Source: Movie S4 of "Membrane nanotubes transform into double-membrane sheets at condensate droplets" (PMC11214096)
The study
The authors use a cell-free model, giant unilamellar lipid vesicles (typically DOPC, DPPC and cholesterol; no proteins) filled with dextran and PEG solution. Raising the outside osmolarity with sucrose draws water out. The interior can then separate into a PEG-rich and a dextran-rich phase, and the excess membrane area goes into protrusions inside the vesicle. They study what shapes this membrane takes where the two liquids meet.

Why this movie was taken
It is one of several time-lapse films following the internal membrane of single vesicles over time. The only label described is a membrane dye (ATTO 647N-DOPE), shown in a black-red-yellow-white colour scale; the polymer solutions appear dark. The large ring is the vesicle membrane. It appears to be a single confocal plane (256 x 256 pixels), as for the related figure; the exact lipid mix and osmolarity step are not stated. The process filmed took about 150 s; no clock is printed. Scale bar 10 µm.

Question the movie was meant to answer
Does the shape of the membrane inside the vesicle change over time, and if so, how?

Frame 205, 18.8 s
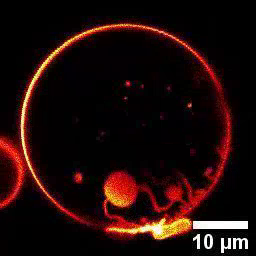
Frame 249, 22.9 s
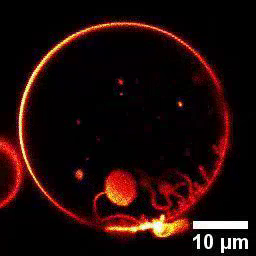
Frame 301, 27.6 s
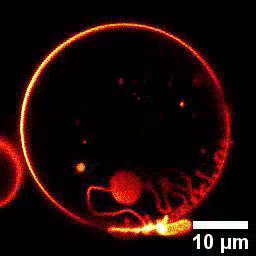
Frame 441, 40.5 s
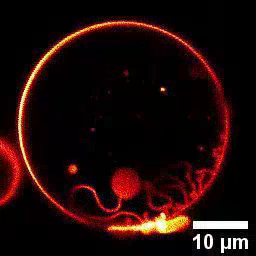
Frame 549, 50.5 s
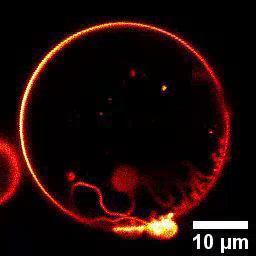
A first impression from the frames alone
A double-membrane disc shrinks into the swollen tip of its own tube: sheet to tube, without rupture or a neck cutting it off. The frames show the disc going from about 6.5 µm to about 1 µm while staying rounded and evenly filled, and ending as a faint bulb on a traceable tube. Its width is unchanged across the abrupt focal shift near 64 s although its signal jumps, so defocus does not explain the shrinkage. From known physics, adhesion to a liquid interface and large size favour sheets, while rim bending favours tubes. A slow, complete reversal therefore suggests that the balance of tension, wetting or spontaneous curvature crossed over during filming. Sheet draining into tube is inferred, because one plane cannot exclude bowl formation at intermediate times.

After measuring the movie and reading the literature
Membrane disc shrinks back into a thin tube
In one filmed lipid vesicle, a flat double-membrane disc steadily shrank over about two and a half minutes while the thin tube attached to it grew longer, which is the reverse (sheet-to-tube) change that the authors filmed on purpose and named in the movie's title.

This vesicle holds two polymer solutions with an interface between them. Membrane that the shrunken vesicle no longer needs lies on that interface as thin tubes or flat double-membrane discs. The first reader saw the large disc get smaller and end as a bulb on its own tube, and proposed that a sheet was turning into a tube because an energy balance had crossed over.

What cannot be tested comes first. The film is one plane, only the membrane is labelled, and nothing in it measures tension, wetting or curvature. The cause is therefore untested, and the claim covers one disc in one vesicle.

The change of shape is there. Disc diameter falls from 6.4 µm to about 1.5 µm, nearly in a straight line at 0.037 µm per second up to 112 s. The plane changes suddenly at frame 700. The disc becomes about four times brighter, but its width stays near 4.2 µm and the slope is the same on both sides, so defocus does not explain the shrinkage. The visible tube lengthens from about 20 to 54 µm, with uncertain stretches. A closed double-walled sphere of the same area would be about 3.2 µm wide; the object shrinks below that without showing a ring.

The area budget closes only loosely. The visible tube must be 0.37-0.53 µm wide to hold what the disc lost, and brightness suggests 0.23-0.39 µm. Half or more of the area is placed. At the authors' 93 nm tube width only a quarter would be. The outer ring grows 1.1%, mostly at the refocus, and shrinks slightly in S2 and S3 while discs grow. Some exchange with the outer vesicle is neither shown nor excluded; the authors argue against it from two forward cases.

Both other movies opened show the forward change, tube to disc, and none repeats the reverse. The same size measure reports growth in S3.

The source paper already reports this. The movie's legend is 'Membrane sheet-to-nanotube back transformation trajectory'. The text says tubes and sheets transform reversibly, citing Movies S2-S4, and the authors' model puts the two states so close that a very small shift in spontaneous curvature reverses the preference. Figs. 3, 4, 5, S6 and S11 were viewed; none plots the shrinking disc.

What is left is a shrink curve and a rough area budget from one vesicle. The observation is real, its geometric reading is right, its cause is untested, and it is the authors' own stated result.

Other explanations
1. Disc only leaves the focal plane (<3%). For: it dims before 64 s and the plane jumps. Against: diameter unchanged across the jump (4.25 to 4.15 µm) while brightness rises about fourfold; it keeps shrinking when bright.
2. Closure to a bowl or double-membrane sphere (<3%). For: known route for large sheets (PMC3299685). Against: about 63 µm² would make a double-walled sphere about 3.2 µm wide (my calculation), but the object passes to about 1.5 µm and shows no ring. A brief bowl at intermediate times is not excluded.
3. Pinch-off or rupture (about 3%). Against: gradual change, tube traceable to the bulb.
4. Part of the disc membrane flows into the outer vesicle, by re-swelling or tension (about 25% as a contributor). For: ring radius +1.1%, where the whole disc would need about 0.7%; opposite sign in S2 and S3; a budget that may not close. Against: most of the rise is at the refocus; the authors report near-constant vesicle diameter in 2 forward cases (Fig. S6).
5. Movie played backwards (<3%). Against: total signal falls overall from start to end, as bleaching would give, and the legend gives this direction.

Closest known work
Nearest: PMC11214096 (source, opened): same event, same movie, same name, same near-transition explanation. Left over: a shrink curve and a rough area budget for the reverse direction, which I did not find there.
Others, passages read:
- PMC6465328 (opened): review of nanotubes in PEG/dextran vesicles under deflation; no sheet-to-tube change in the passages returned.
- PMC12550850 (opened): adhered vesicles flattened to discs reversibly by osmolarity; whole vesicles, not a disc draining into its tube.
- PMC3299685 (opened): double-membrane sheets close into double-membrane vesicles above a critical size; same rim-energy physics, different end state.
- PMC8433588 (opened): droplets wetting plant vacuole membranes, buds against nanotubes; no sheet-to-tube change in the passages returned.

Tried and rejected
- First automatic tracking locked onto the wall or tubes in several frames (e.g. 439, 493) and after about 115 s; replaced by hand-anchored tracking. One failed late point there (frame 1444, 4.49 µm) is removed by the shape filter.
- An anchored run failed on an index error and a tube-width run on a code error; both rerun.
- Control: the same size measure finds growth in S3, 1.8 to 5.8 µm, so it is not biased towards shrinkage. S2 values are unstable (3.9-6.2 µm late) and were not used.
- Area budget: my first wording, 'most of the area is in the tube', was too strong. The end frames chosen change the required width from 0.37 to 0.53 µm, against 0.23-0.39 µm from brightness.
- Vesicle re-swelling: ring +1.1% in S4, and -0.6% (S3) and about -0.7% (S2) while discs grow; not separable from refocus.
- S4-to-S3 matching by correlation: best 0.44-0.51, early S3 frames mostly matching late S4; similar layout, not proof of continuity.

